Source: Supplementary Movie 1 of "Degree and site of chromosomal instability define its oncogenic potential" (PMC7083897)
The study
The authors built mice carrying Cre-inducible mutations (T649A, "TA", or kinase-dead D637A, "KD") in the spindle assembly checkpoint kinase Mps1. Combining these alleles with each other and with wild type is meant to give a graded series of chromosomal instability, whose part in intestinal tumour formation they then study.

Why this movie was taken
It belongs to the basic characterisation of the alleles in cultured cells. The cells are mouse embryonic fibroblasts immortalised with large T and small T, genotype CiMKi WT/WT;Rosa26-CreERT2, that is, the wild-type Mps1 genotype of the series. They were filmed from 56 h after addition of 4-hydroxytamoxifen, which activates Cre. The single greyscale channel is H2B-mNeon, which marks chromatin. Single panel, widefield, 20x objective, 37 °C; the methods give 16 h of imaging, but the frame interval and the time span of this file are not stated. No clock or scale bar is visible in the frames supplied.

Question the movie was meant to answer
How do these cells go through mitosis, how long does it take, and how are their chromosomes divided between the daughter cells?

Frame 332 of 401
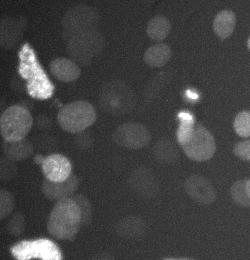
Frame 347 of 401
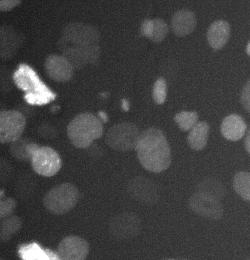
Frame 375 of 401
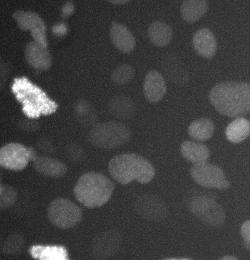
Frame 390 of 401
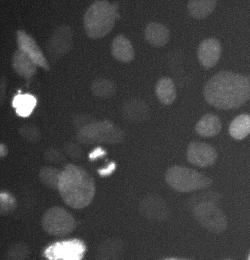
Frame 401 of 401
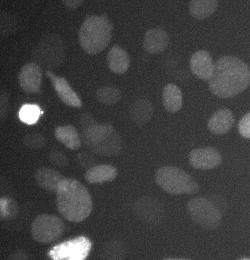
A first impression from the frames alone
A wild-type cell holds a Y-shaped plate, then divides its chromatin three ways. Seen: a ring at 349, a bar at 351-352, an irregular then Y-shaped mass to about 366, and three unequal masses moving apart by 369. The mitosis takes about 18 frames against 4-8 for most neighbours. Inference: the checkpoint delayed anaphase but was eventually satisfied on a three-pole spindle, so a wild-type Mps1 baseline still contains gross missegregation. Extra centrosomes after tetraploidy, tolerated because large T disables p53, are the likely cause. This matters because such a background error could be counted as mutant-induced instability. One cell only.

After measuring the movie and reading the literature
A large wild-type cell splits three ways
In the wild-type control film, 1 of 20 timed divisions was slow and pulled its chromosomes into three groups instead of two, a known kind of error in immortalised fibroblasts; why this cell did so was not tested.

What could not be tested comes first. The film shows only chromatin, so spindle poles, centrosomes, ploidy and checkpoint activity are all inferred, and there is no untreated wild-type film.

The event itself is real. In 1 of 20 timed mitoses of the wild-type movie, a broad, creased nucleus condenses at frames 348-349, forms a bar at 351-352, broadens, becomes three-armed by 359-364 and comes apart into three groups by 368. The elongated neighbour carries 11.4 thousand units before they touch and 11.7 thousand after, so it did not supply the third group. The groups hold roughly 40, 36 and 23 percent of the recovered chromatin. That inequality is modest: bipolar daughters measured the same way reach a ratio of 0.69, against 0.57 for the smallest and largest groups here. One group respreads into a nucleus; the other two leave the field.

The cell is slow: 16-17 frames from condensation to anaphase, against 4-7, median 5, in 18 bipolar mitoses. A notched nucleus with an L-shaped plate took 10 frames and divided in two. The three-way mother is the largest measured, by roughly 1.2 to 2.5 times. Size alone does not decide the outcome, since two other large nuclei divided normally in about 6 frames.

The best explanation is a polyploid cell with extra centrosomes, a tripolar spindle and a working checkpoint. In Movie 2 a large KD/KD nucleus also separates into three, about four frames after condensation. This fits a wait imposed by Mps1, but it is one cell against one with unstated frame intervals, and two other KD/KD cells stay condensed for many frames without a seen anaphase. Pole splitting during the delay remains possible.

The paper's text does not mention multipolar division in these cells. Fig. 1d puts wild-type severe errors just above zero, so one such cell is compatible with the baseline and does not threaten the large mutant effect. In the review file the authors say that wild-type MEFs become polyploid within few passages. Multipolar division of p53-null tetraploid MEFs is well described, and spontaneous tripolar division occurs at 1-2 percent in MCF10A.

So the observation is confirmed in one cell, its cause is plausible but untested, and the biology is already known. One in 20 gives no usable rate. A centrosome marker and DNA content in this line would settle the cause.

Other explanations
1. Pole splitting during the delay. For: a bar at 351-352 looks like a bipolar plate and the Y appears later; mitotic delay causes centriole disengagement. Against: the bar lasts two frames; a Y-shaped plate seen edge-on is also a bar; multipolarity was only 10.3% in RPE1 after 8 h arrest. Seen: order of shapes. Untested: poles. About 20%, and it can coexist with the best explanation.

2. One group belongs to the overlapping neighbour. Against: 11.4k before, 11.7k after, still whole. About 2%.

3. Bipolar anaphase with a large lagging mass. For: smallest group only 20-23%; middle and lower groups stay close and touch at 377-378; bipolar pairs themselves measure down to 0.69. Against: three-armed mass beforehand and a triangle of compact groups at 368. About 5%.

4. Cell death or fragmentation. Against: the lower group respreads into a nucleus (383-401). The other two leave the field, so their fate is unknown. About 1%.

5. Two overlapping mitotic cells. Against: one condensation event and conserved signal. A binucleate single cell is not excluded and would fit the best explanation. About 2%.

6. Effect of 4-OHT, Cre or light. Not testable: no untreated WT movie supplied.

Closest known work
Nearest: PMC3208627 (passages read). Live imaging of Cyto-B-induced tetraploid MEFs; a tripolar division of a p53-/- MEF is shown, multipolar mitosis reaches 38%, extra centrosomes are stained. Same cell type and error. Left as different: here spontaneous, in a large-T line, one cell, no centrosome data. Nothing of mechanism is left as new.

PMC3248137 (passages read): over 80% of mitoses multipolar after DCB in mouse fibroblasts (data not shown there), unequal segregation.

PMC13325660 (passages read): spontaneous, mostly tripolar, mitosis in MCF10A at about 1-2%, with high survival. Same spontaneous event, human cells.

PMC5474744 (passages read): delay causes centriole disengagement; basis of rival 1.

PMC11287020, PMC10778991 (search listing only, not opened).

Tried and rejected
- Neighbour as source of the third group: rejected by photometry.
- Repeated or spliced frames: none.
- Other three-way candidates in Movie 1: frames 293-302 are two adjacent bipolar mitoses plus debris; 341-347 is bipolar with debris; the clover-shaped bright object of frames 1-135 never divides.
- Cell at the bottom edge, frames 165-191, leaves the field; not timed.
- Automatic areas failed for several dim mothers (masks ran to the crop edge) and were dropped; the target's own mask is only an upper bound.
- My first version gave bipolar daughter ratios as 0.78-1.0 from seven pairs; it left out pair M (0.69) and B (0.93). Corrected here.
- My first version gave other mothers a maximum of 1,224 px; a check gives 1,467 px for one. Corrected here.
- DNA content between cells: not measurable with variable H2B expression.

